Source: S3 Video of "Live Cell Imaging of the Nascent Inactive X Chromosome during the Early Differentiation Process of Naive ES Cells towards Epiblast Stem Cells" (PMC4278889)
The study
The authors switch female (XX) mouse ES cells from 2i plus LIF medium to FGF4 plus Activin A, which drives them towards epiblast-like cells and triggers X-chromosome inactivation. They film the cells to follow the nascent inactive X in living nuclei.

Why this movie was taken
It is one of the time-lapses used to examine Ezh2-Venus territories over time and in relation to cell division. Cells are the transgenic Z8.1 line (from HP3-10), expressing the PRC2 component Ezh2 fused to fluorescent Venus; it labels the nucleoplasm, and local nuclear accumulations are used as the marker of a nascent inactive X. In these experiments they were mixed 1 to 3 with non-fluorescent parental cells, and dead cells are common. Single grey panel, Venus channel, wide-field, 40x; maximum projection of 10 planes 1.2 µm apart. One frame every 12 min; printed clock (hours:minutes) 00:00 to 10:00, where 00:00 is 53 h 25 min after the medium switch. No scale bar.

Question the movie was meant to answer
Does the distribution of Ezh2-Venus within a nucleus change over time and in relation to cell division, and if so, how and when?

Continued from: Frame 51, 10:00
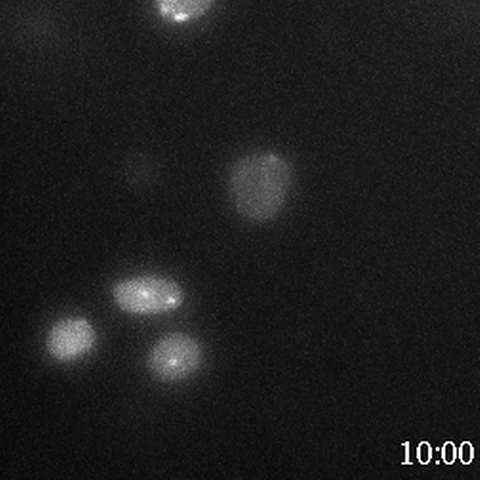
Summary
Ezh2, the catalytic subunit of PRC2, cycles between a nucleoplasmic pool and local chromatin domains, probably recruited by Xist RNA on an inactivating X. The mother nucleus holds two Ezh2-Venus foci at 00:00. By 00:24 its boundary has gone and Venus is diffuse, with one spot remaining; by 00:36 no focus is clear. Two compact daughter nuclei have reformed by 01:00, evenly grainy. Small foci appear in both at 02:11, and each daughter shows two by 02:36.

These pairs then last for hours, mostly near the nuclear rim, while the nuclei stretch, bend and draw out tails, and they grow stronger: the brighter focus rises from about 1.6 times the nucleoplasm around 03:00 to over 2 times in both sisters by 05:24. One daughter's pair fades around 07:12 but is clear again by 07:23–07:48, so depth or shape probably hid it. That daughter loses distinct foci at 09:12, becomes diffuse at 09:24, splits by 09:48 and forms two round nuclei by 10:00, one with a small focus. Its sister stays in interphase and keeps its foci.

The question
Yes, the distribution changes with division and within interphase, though one lineage answers only partly. Foci are lost around mitosis (00:24–00:36; 09:12–09:24), are absent from newly formed nuclei (01:00–02:00), return about 70 minutes after the nuclei reform (02:11–02:36), then persist (04:59, 07:48). The second division repeats the loss, but one granddaughter has a focus at 10:00, so the delay before return may vary.

Within interphase, frame-to-frame changes in spacing and brightness fit rotation, deformation or depth. The slow strengthening from 02:36 to about 06:00 outlasts many orientations in both sisters and approaches or passes the mother's level before mitosis, so PRC2 probably keeps accumulating; the brightest foci clip the display, so the rise is a lower limit and the later fall in the upper sister is hard to read. Weak residual enrichment in mitosis cannot be excluded, and Venus alone cannot prove that the foci are inactive Xs.

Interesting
The mother and both daughters each carry two foci, while two neighbours each show only one (07:23–09:00; on and off 08:12–10:00). Two inactivating Xs, tetraploidy, which in other ES cells leaves one active X per diploid set (PMC2680018), or a non-X Polycomb domain could explain the pair. I am confident of the pairs, not their identity. Xist RNA FISH with X-chromosome and autosome DNA FISH on the same cells after filming would separate these.

The foci usually travel with the nuclear rim while the nucleus reshapes (04:59, 07:48), suggesting tethering to the envelope. Confidence is moderate, because projection hides depth. Three-dimensional imaging with a lamin marker, with and without lamin B receptor, would test it.

Return may differ between divisions and sisters: at 10:00, one granddaughter has a focus within about 25 minutes of chromosome separation and the other has none. S2 Video of the same study shows similar variation: foci about an hour after one division, but within about 12 minutes after another, where they then persisted. Retained H3K27 methylation or remnant PRC2 could speed return; Xist RNA itself leaves the inactive X during mitosis in pre-B cells (PMC12431858). Confidence is low to moderate, since here it rests on one final frame. Faster filming of many divisions with tagged Xist RNA and a live H3K27me3 probe would show which predicts early return.

